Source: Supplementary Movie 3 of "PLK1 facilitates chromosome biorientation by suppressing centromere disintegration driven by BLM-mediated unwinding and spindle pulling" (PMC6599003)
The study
The authors use live imaging, immunostaining and chromosome spreads of cultured human cells to ask what PLK1 does for chromosomes attached to the bipolar spindle. PLK1 activity is blocked with the small-molecule inhibitor BI2536.

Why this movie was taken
To inhibit PLK1 only after cells had reached metaphase with active PLK1. hTERT-RPE1 cells stably expressing GFP-tagged PLK1 were released from G1/S, held at metaphase with the APC/C inhibitor ProTAME, and filmed immediately after BI2536 was added. Green is GFP-PLK1, a protein found mainly at kinetochores and centrosomes in early mitosis; red is presumably DNA stained with SiR-DNA. Single panel, one cell. The methods describe a 40x oil objective and eight z-planes 800 nm apart, with in-focus planes extracted. The printed clock runs from 00:00 to 03:30 over 22 frames, presumably h:min, so about 10 min per frame. No scale bar is visible in the frames seen.

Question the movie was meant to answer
What happens to the chromosomes and to the GFP-PLK1 signal when PLK1 is inhibited after metaphase has been reached?

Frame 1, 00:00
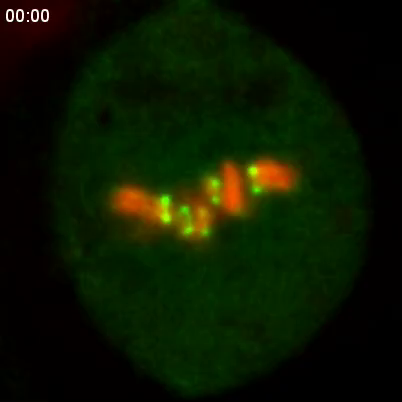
This RPE1 cell is held in metaphase, its chromosomes gathered midway between the two spindle poles. Each chromosome is a pair of sister chromatids joined by cohesin, and each sister builds a kinetochore that microtubules grip. When the sisters attach to opposite poles, the pull on them is balanced and the chromosome stays near the equator. Normally the APC/C would then trigger destruction of securin and cyclin B, freeing separase to cut cohesin; ProTAME blocks that step, so the plate must endure spindle pulling for much longer than usual.

PLK1 docks on phosphorylated kinetochore proteins through its polo-box domain, and from other work it helps establish stable microtubule attachment. BI2536 blocks its kinase activity, so the test is whether an already aligned plate still needs that activity, and whether PLK1 stays docked without it.

At this starting point the chromosomes form a compact, slightly bent plate, with no chromosome stranded near a pole in this plane. GFP-PLK1 marks several paired spots lying across the plate, as expected for sister kinetochores facing opposite poles, so these chromosomes are probably bioriented. A fainter pool fills the cytoplasm. No centrosome spots stand out, probably because the poles lie outside this plane. The drug has only just been added, so this is effectively the baseline.

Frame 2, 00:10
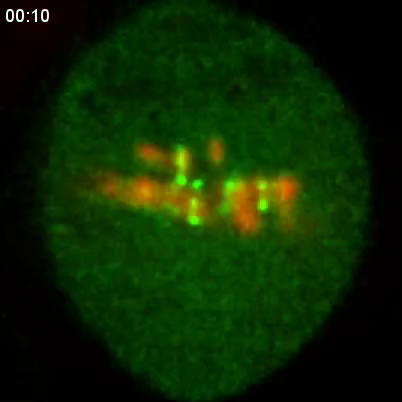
The spindle still holds nearly all chromosomes in the plate ten minutes after BI2536 addition, but it may be straining some centromeres. Two small chromosome segments lie off the main row toward one pole. They could be chromosomes whose balanced pull is failing, if kinetochores or their attachments weaken without PLK1 activity, or simply the plate's edge now cut by the optical plane, so they do not yet show that the plate is loosening.

GFP-PLK1 still marks bright kinetochore spots, many in pairs across the plate. Blocking the kinase has therefore not stripped PLK1 off, as expected if the polo-box domain does the docking. Beside the displaced segments the signal runs as a streak that overlaps DNA and spans about one and a half times the spacing of any pair at baseline, perhaps a centromere stretched between sisters under tension, though overlapping kinetochores could look similar. Other pairs keep their baseline spacing. The cytoplasmic pool looks brighter, but a change of plane could explain that.

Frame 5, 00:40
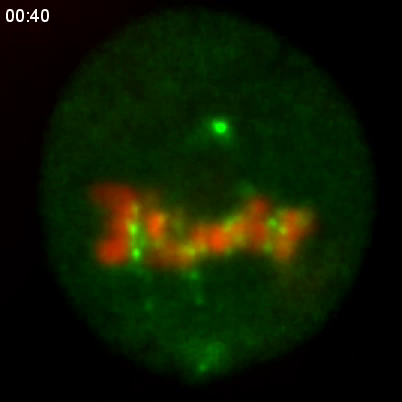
The spindle still holds most chromosomes at the equator forty minutes after BI2536 addition: they form one continuous, bowed plate, about as compact along the spindle axis as at the start, with no large chromosome stranded near a pole in this plane. The scattered DNA pieces seen at 00:20 and 00:30 therefore probably came from a plane near the plate's edge, where a neighbouring cell's flat nucleus also came into view, and the loss of kinetochore spots then is not evidence of PLK1 release.

GFP-PLK1 still marks kinetochores, including a line of spots across one end of the plate, so docking continues with the kinase presumably blocked. It also labels a bright focus on the spindle axis, almost certainly a centrosome now in plane; a weaker patch near the opposite cell edge may mark the other pole. A few faint spots lie off the DNA on that side. They could be kinetochores pulled poleward, but one frame cannot show that.

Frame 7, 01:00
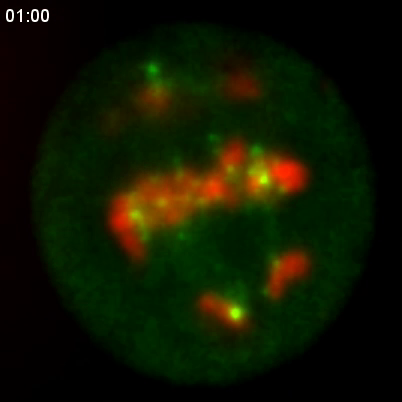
The metaphase plate is now losing chromosomes to both poles. At 00:50 a small DNA mass with PLK1 spots lay off the plate toward one pole and an elongated piece lay near the other; by 01:00 larger masses sit near both, one overlapping a bright PLK1 focus. Some may have come into the plane, but this clearly exceeds the earlier scatter.

The spindle itself has not collapsed. Both probable centrosomes keep about the same separation, and the plate tilts with their axis. The fault therefore probably lies at centromeres or kinetochore attachments, so that these chromosomes no longer resist opposing pulls. At 00:50 a faint PLK1 thread, almost free of DNA stain, left the plate, met the inner tip of the elongated piece and continued more dimly toward the centrosome. The part between plate and chromosome could be centromere DNA drawn out behind it, but a line that reaches the centrosome could equally be a spindle fibre. Dim spots persist just off the plate. Whether the displaced masses are whole chromosomes or separated sisters is unclear.

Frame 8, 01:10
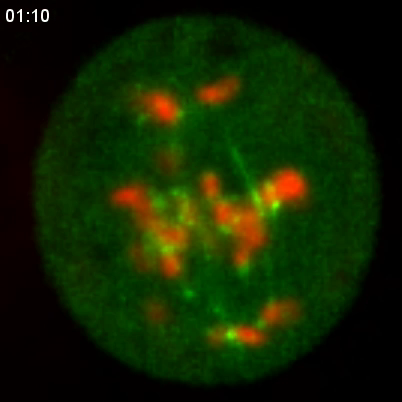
The spindle is now breaking up the plate. The continuous plate of 01:00 appears as two irregular clumps with a poorly filled gap between them, while compact chromosome masses stay near both poles. The masses near one pole sit farther out, as does the PLK1 focus beside them, so that pole has moved or tilted with its chromosomes. Many chromosomes remain in the middle, so this is not the synchronous sister separation of anaphase, and the plane may exaggerate the gap.

A straight GFP-PLK1 thread, with almost no visible DNA stain, runs from the plate's edge across more than a third of the pole-to-pole distance, nearly five times the spacing of sister kinetochores at baseline. It is brightest at the plate end and points at a displaced chromosome near the other pole, not at the PLK1 signal there. That geometry suggests stretched, unravelled centromere DNA, though an unusually bright spindle fibre cannot be excluded. In other work PLK1 binds PICH, which coats ultrafine DNA threads that DNA dyes miss (PMC3401297), and PLK1 inhibition lets PICH recruit the BLM helicase, which unwinds centromeres (PMC12373852). Stretching would require microtubules still gripping kinetochores, which favours centromere failure over simple detachment. PLK1 spots lying off the DNA toward the opposite pole fit the same idea.

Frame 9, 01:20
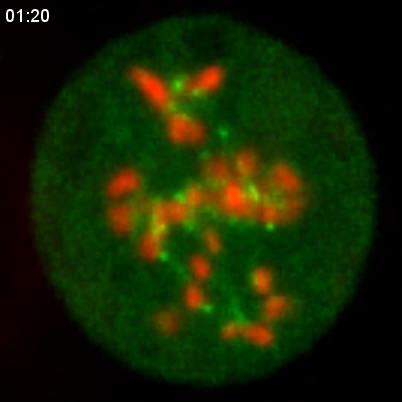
The spindle still holds a band of chromosomes at its equator while more lie along the way to the poles. The two clumps of 01:10 again form a nearly continuous, tilted band, so that gap was at least partly the optical plane, yet more separate bodies now surround the band, so chromosomes are still being lost from it. Small DNA bodies line up between the band and one pole, one with a PLK1 spot at its poleward side, as if its kinetochore were leading. At the other pole, three masses surround a PLK1 focus, probably the centrosome, with kinetochore-like spots on their inward sides.

A shorter, fainter PLK1 line persists near where the long thread was: it runs from a bright streak in the band toward a DNA-poor PLK1 spot lying just beyond the chromosomes. If this is the same structure, a kinetochore may sit at the far end of a drawn-out centromere, though an optical section or a recoil could also shorten it. On the opposite side, another spot projects from the band and trails a faint strand toward the other pole. Centromeres may thus still be stretched in both directions. PLK1 remains docked throughout.

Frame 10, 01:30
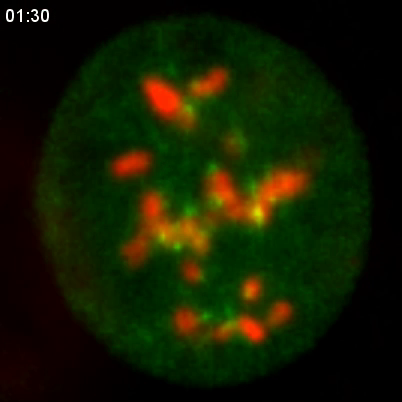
The spindle now holds displaced chromosomes gathered around both poles while a middle group persists. Near one pole, five DNA bodies form a loose arc around weak PLK1 signal, probably at or near the centrosome. One of them has a PLK1 spot on its inner side, toward the pole. It may be the body that trailed nearer the band at 01:20, now farther poleward, though ten-minute gaps make that match uncertain. A kinetochore facing the pole with the DNA behind it is what continued microtubule grip would produce, so simple detachment remains less likely.

The band is thinner and bent, its two parts barely joined. PLK1 spots project from it toward both poles, as if kinetochores there are still pulled in opposite directions. No long thread is visible, so this frame adds no direct evidence of unravelled centromere DNA. Several polar bodies are small and show at most one clear PLK1 spot, which could fit single sisters, but paired kinetochores may be unresolved or out of plane.

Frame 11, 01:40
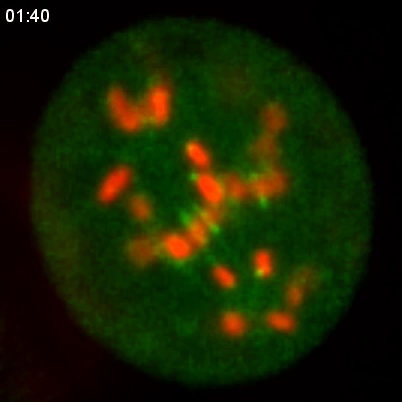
The spindle keeps chromosomes split between a central band and both poles, and it has probably rotated as a unit: the two polar groups shifted in opposite directions sideways, and the middle of the band became steeper. The opposing pull on the band persists. GFP-PLK1 spots sit off the DNA on both sides, including an apparent pair flanking one narrow chromosome segment, as expected if kinetochores are drawn outward ahead of their chromatin. A short PLK1 streak also crosses the band there, perhaps strained centromere material or merely overlapping spots.

Toward one pole, a small body again carries its only clear PLK1 spot on its poleward side, supporting continued microtubule grip. If it is the body I followed at 01:30, it now lies nearer the band, so steady poleward travel is not established. The weak PLK1 signal at that pole has faded, but bright kinetochore spots argue for a plane change over general PLK1 release.

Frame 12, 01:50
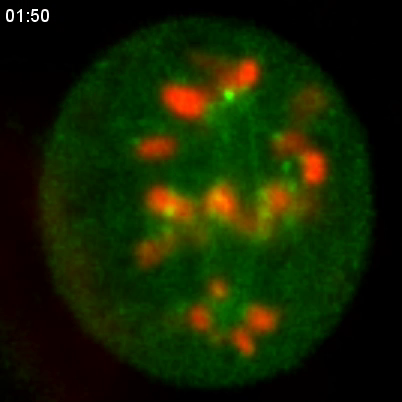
The spindle has turned back as a unit but stays bipolar, with displaced chromosomes at both ends and a remnant at its equator. The band and both polar groups swing round together, opposite to the turn at 01:40, so most of the apparent rearrangement is rotation plus a new plane. A sharp GFP-PLK1 focus, probably a centrosome, reappears between two large chromosome masses, and at the other pole four small bodies ring a PLK1 haze, as if still tethered there. PLK1 thus persists at the centrosome too.

The equatorial band is now broken into clumps, some gaps perhaps due to the plane. Its PLK1 is more smeared than at 01:40, with one streak running roughly along the spindle axis beside a chromosome, possibly strained centromere or overlapping kinetochores.

Faint PLK1 lines run between the focus and the band, probably spindle fibres. They stand out from the cytoplasm less than half as strongly as the 01:10 thread did, so spindle fibres do carry some label but that thread was not a typical one. One body beside the spindle carries its spot on the side away from the spindle axis, so not every visible kinetochore appears to lead poleward.

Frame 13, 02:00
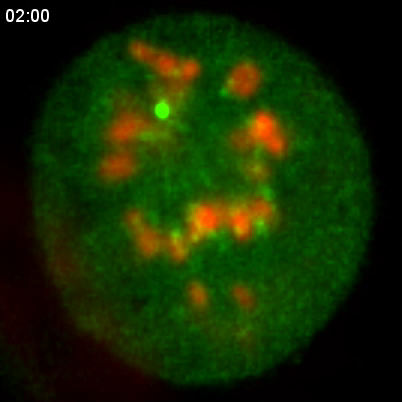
The spindle remains bipolar and still pulls its chromosomes into three groups, one around each pole and one at the equator. A far brighter GFP-PLK1 focus, almost certainly the centrosome glimpsed at 01:50 and now centred in the plane, is ringed by chromosomes, including a chain on its far side. PLK1 is therefore still concentrated at this pole two hours into inhibition.

One displaced body carries its PLK1 spot on the side roughly facing this centrosome, again as if microtubules grip its kinetochore and its DNA trails.

The equatorial band is nearly continuous again, so its breakup at 01:50 was probably mostly the plane. PLK1 spots flank its chromosomes on both poleward sides, so some sister kinetochores are probably still pulled oppositely. Only two bodies show near the other pole; the rest may be out of plane, so their absence does not show that they returned to the equator.

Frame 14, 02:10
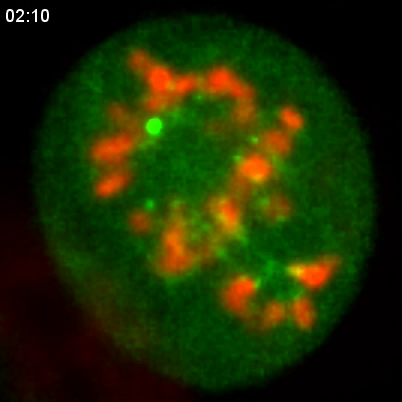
The spindle's poleward grip on displaced chromosomes is clearest here at the pole opposite the bright centrosome. At least four DNA bodies surround a faint GFP-PLK1 haze, and several carry PLK1 spots on their inner sides; one tapers to a PLK1-marked tip pointing inward. Kinetochores leading and arms trailing is what microtubule pulling would produce, so PLK1 inhibition has not simply detached these chromosomes. The return of this group also supports the plane as the reason only two bodies showed at 02:00. One clear spot per body would fit separated sisters, but does not prove it.

The equatorial group persists as an uneven band, tilted again with the spindle axis. Beside it, a small body has a PLK1 spot set clearly off its DNA toward the bright centrosome, and two more spots project from the band toward that side, perhaps kinetochores drawn away on stretched centromeres. No connecting thread is visible. PLK1 remains at kinetochores and strongly at the centrosome.

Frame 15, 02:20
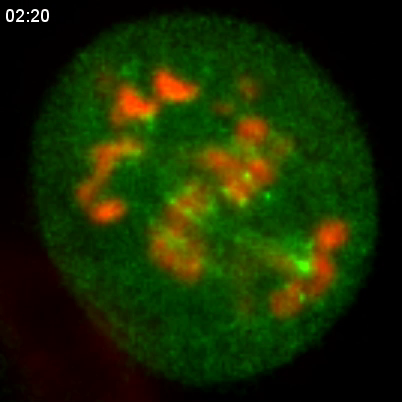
The spindle keeps its bipolar grip on all three chromosome groups, and the optical plane has moved from one centrosome toward the other. The intense GFP-PLK1 focus of 02:10 is gone, while a bright focus now sits where the opposite polar group had only haze, with chromosomes curved around its outer side. This is almost certainly the second centrosome, so PLK1 probably persists at both poles despite BI2536.

A faint PLK1 band fans from this focus toward the equator, probably spindle fibres. A blurred DNA streak along it could be a chromosome being drawn poleward or one lying out of focus. At the first pole, two chromosomes end in PLK1-marked tips pointing inward, again as if kinetochores lead and arms trail.

The equatorial band now shows two clumps, but similar gaps have closed before. PLK1 spots flank both poleward faces and a short streak crosses one clump, so opposing pull probably continues there. One spot lies off the DNA toward the second centrosome, perhaps a kinetochore drawn away, though no thread connects it.

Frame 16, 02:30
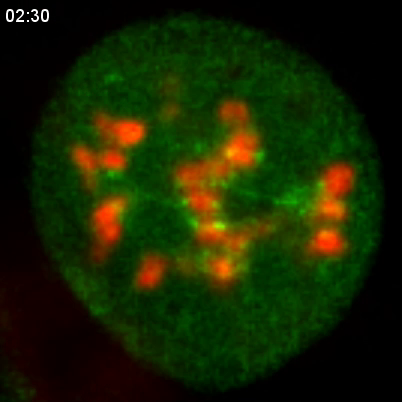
The spindle still pulls in opposite directions on some equatorial chromosomes two and a half hours into inhibition. Two neighbouring segments of the middle group each have GFP-PLK1 spots on both poleward sides, the pattern expected of sister kinetochores attached to opposite poles. PLK1 inhibition has therefore probably not made every chromosome lose biorientation, at least by this time. The gap in the band at 02:20 has closed, so it was probably rotation or a plane change.

The polar groups have swung round together with the band, so the spindle has turned as a unit again. The second centrosome's sharp focus is now a PLK1 haze inside a row of three chromosomes, probably because its centre left the plane. Faint PLK1 lines between haze and band look like spindle fibres. A dim DNA extension reaches from the band toward this pole, perhaps a strained or trailing chromosome, but it carries no clear leading kinetochore. At the opposite pole, one PLK1 spot again sits on a chromosome's inward side, consistent with continued microtubule grip.

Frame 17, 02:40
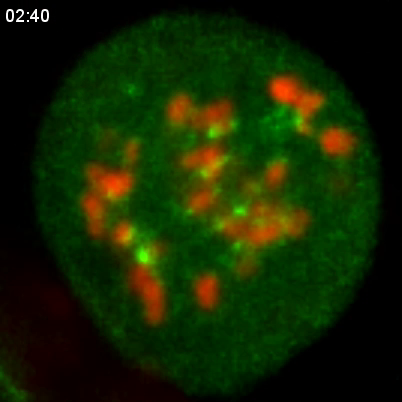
The spindle keeps pulling on both sides of its remaining equatorial chromosomes while more of them seem to sit off the equator. One small segment still has GFP-PLK1 spots on both poleward faces, so some biorientation probably survives. Beside a neighbouring segment, a PLK1 streak runs along the spindle axis and overlaps faint DNA, perhaps a centromere under strain or two kinetochores that are not resolved.

Between the equator and the second centrosome's haze, a small DNA body carries a faint PLK1 spot on its poleward side, as if its kinetochore leads. It could be the dim extension of 02:30 now separated from the band, or a chromosome that entered the plane.

The whole spindle has turned again, and the band has opened into clumps, though such gaps have closed before. At the first pole a bright PLK1 focus reappears, probably the centrosome, with a PLK1 spot on the near side of an adjacent chromosome, so docking continues.

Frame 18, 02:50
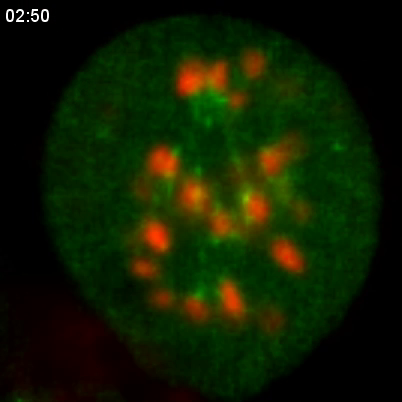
The spindle is turning through the cell while staying bipolar, and its equatorial chromosomes now appear spaced apart as separate bodies in a loose, bowed row. It has turned by roughly 50 degrees in ten minutes, the largest step of a swing that has gone in one direction since 02:10, while the pole-to-pole distance and the cell's outline have changed little. Rotation and a new plane explain part of the spacing; whether the band has lasting gaps needs later frames.

Opposing pull probably persists on some of these chromosomes. One small body has GFP-PLK1 on both poleward sides. A neighbour carries a PLK1 streak along its flank, parallel to the spindle axis, and another has a PLK1 spot well off its DNA toward the second pole. These could be kinetochores drawn outward on strained centromeres, though faint lines reaching toward that pole's haze may be spindle fibres.

Around the first pole, chromosomes form a wide arc about weak PLK1 spots, several elongated and pointing roughly inward, as if still tethered. The bright focus there has gone, most likely out of plane, since kinetochores remain labelled.

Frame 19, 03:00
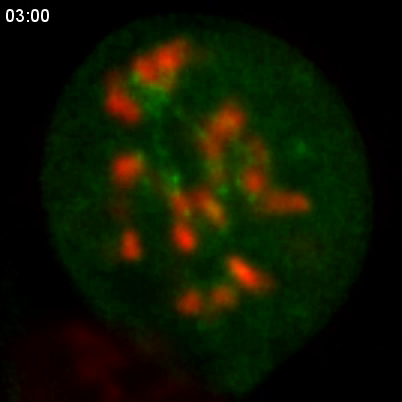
The spindle still draws equatorial kinetochores toward opposite poles after three hours of inhibition. One narrow chromosome segment has a bright GFP-PLK1 spot just off its DNA toward the second pole and a weaker spot on its other side, and a neighbour carries a PLK1 streak along the spindle axis. Both fit sister kinetochores, or centromere material, under opposing tension, though overlapping kinetochores could also produce the streak.

Faint DNA now bridges some middle chromosomes that looked separate at 02:50, so that spacing was at least partly the optical plane. The spindle has turned again, and the group is more ragged along its axis. One irregular mass trails a dim mix of DNA and PLK1 toward a PLK1 spot, possibly stretched chromatin.

At the second pole, chromosomes again curve around the PLK1 haze, with faint lines, probably spindle fibres, running from it toward the equator. The first pole shows fewer bodies and little PLK1, probably because of the plane, since labelled kinetochores elsewhere show that PLK1 stays docked.

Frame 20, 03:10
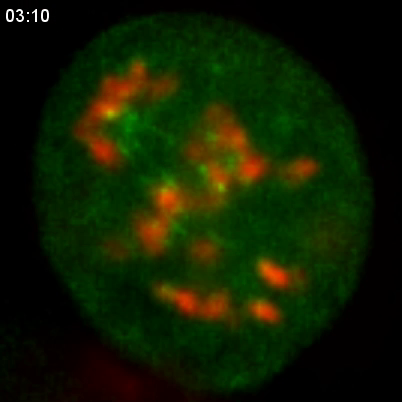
The spindle still pulls in opposite directions on some equatorial chromosomes. A small middle segment has GFP-PLK1 spots on both poleward sides, lined up along the spindle axis, and a neighbour carries a PLK1 cap toward the second pole with a faint streak toward the first. Both fit sister kinetochores under opposing pull, so some biorientation probably survives.

Dim DNA again links most of the equatorial group into a tilted band, so the separate bodies I described at 02:50 do not mark lasting breakup. The dim trailing DNA of 03:00 cannot be followed here, leaving chromatin stretching there unproven. The spindle has turned a little farther in the same direction and is now about half a turn from its position at 02:10, so the two poles have changed places.

Chromosomes at the second pole now form a nearly continuous crescent around the PLK1 haze. A bright PLK1 spot sits against the crescent itself; it could be a kinetochore or the centrosome lying partly out of plane, with the haze being nearby kinetochores and fibres. At the first pole more bodies are in plane, supporting the plane as the reason few showed before. One there has a PLK1-marked end pointing along the row, so inward-leading kinetochores are not universal.

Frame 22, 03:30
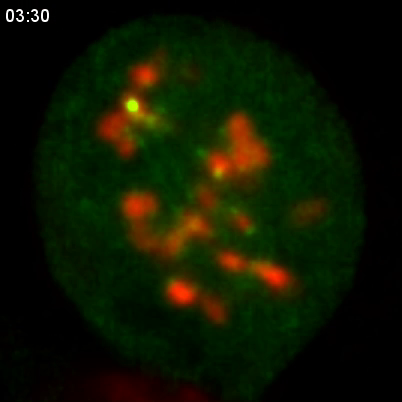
The spindle ends the movie as it has been since about 01:00: bipolar, with chromosomes around both poles and a broken, bent group between them. Its long turn has stopped, with no clear rotation since 03:10. The chromosomes stay condensed and there is no synchronous anaphase, so the APC/C block probably still holds, and the scattering more likely reflects failure under prolonged pulling than normal exit.

Opposing pull persists on at least one chromosome. A small body just off the equator toward the first pole has GFP-PLK1 spots at both ends, roughly along the spindle axis, as expected for sister kinetochores still attached to opposite poles.

At the second pole, a sharp PLK1 focus appeared by 03:20 and remains, almost certainly the centrosome. It sits among the chromosomes, outside the fainter haze, so the haze I treated as the centrosome probably included nearby kinetochores and spindle fibres. PLK1 therefore stays docked through inhibition. No thread is visible, leaving centromere unravelling a plausible but unproven cause.

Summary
Spindle microtubules pull sister kinetochores toward opposite poles, and sister cohesion resists, keeping chromosomes at the equator. ProTAME blocks normal cohesin cutting, so this RPE1 cell's plate had to bear that pull for hours while BI2536 blocked PLK1. At 00:00 the plate was compact, with paired GFP-PLK1 spots across it. Scatter at 00:10–00:30 was ambiguous, and most chromosomes still formed one plate at 00:40. From 00:50–01:00 chromosomes appeared near both poles, and PLK1 threads nearly free of DNA stain left the plate at 00:50 and, most clearly, 01:10, with a fainter one at 01:20. From then to 03:30 the spindle stayed bipolar with chromosomes at both poles and a ragged equatorial group. Many polar chromosomes carried PLK1 on the side facing the pole, suggesting that microtubules still gripped them. Some equatorial ones kept PLK1 on both poleward sides, suggesting continued biorientation. Between 02:10 and 03:10 the whole spindle swung about half a turn in one direction; this and changing planes explain much of the rearrangement. No synchronous anaphase or chromosome decondensation appeared.

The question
The movie answers partly. After PLK1 inhibition, the established plate lost chromosomes to both poles within about an hour (00:00 against 01:00–01:10), and the equatorial group stayed disordered (02:00, 02:40, 03:30). GFP-PLK1 was not stripped off: it remained at kinetochores and at probable centrosomes (02:00, 03:30). Kinetochore spots became weaker relative to the cytoplasm, but they also weakened in a companion movie of the same label (Supplementary Movie 2), so planes or bleaching may suffice. That cell, also at metaphase but with a treatment I cannot confirm, kept a compact plate, discrete spots and no thread for 02:50. If it is the ProTAME-only control, arrest alone did not scatter chromosomes over that time. Cohesion fatigue, the uncoordinated sister separation of long arrests, took about six hours from mitotic entry in RPE1 cells treated with a CENP-E inhibitor (PMC3149067), so loss within an hour of the drug looks fast, although time already spent at metaphase is unknown. The threads suggest centromere stretching without proving it.

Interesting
First, the 01:10 thread points at a displaced chromosome and stands out more than twice as strongly as the probable spindle fibres at 01:50. It could be unravelled centromere DNA coated by PICH, or an unusually bright fibre; the 00:50 thread continues to the centrosome, which fits a fibre as well. Later work shows that PLK1 inhibition lets PICH bring BLM to centromeres, which are then unwound and broken (PMC12373852). I am moderately confident in DNA. Faster imaging with labelled PICH, CENP-A and tubulin, then PICH or BLM depletion, would test this.

Second, chromosomes differ in fate: some sit near poles by 01:00, while a small one still has PLK1 at both ends at 03:30. The few late pairs that could be measured (02:30, 03:00, 03:10, 03:30) sit farther apart than the pairs at 00:00, as if their centromeres yield, but they are few and selected. Centromeres may differ in strength or in microtubule load. Whether polar bodies are whole chromosomes, single sisters or arms torn from their centromeres is not clear. Chromosome-specific centromere labels, followed in three dimensions, and spreads could tell.

Third, the spindle makes a half turn from 02:10 to 03:10, fastest at 02:30–02:50, while the cell outline barely turns, and then stops. In other work PLK1 inhibition raises cortical NuMA in metaphase RPE1 cells, and cortical dynein in HeLa (PMC6240335), which might unbalance cortical pulling; but spindle rotation also follows chromosome scattering in other metaphase arrests (PMC3149067). The turn is well supported, the cause is a guess. Tracking both poles with and without BI2536, and after dynein or NuMA depletion, would test it.

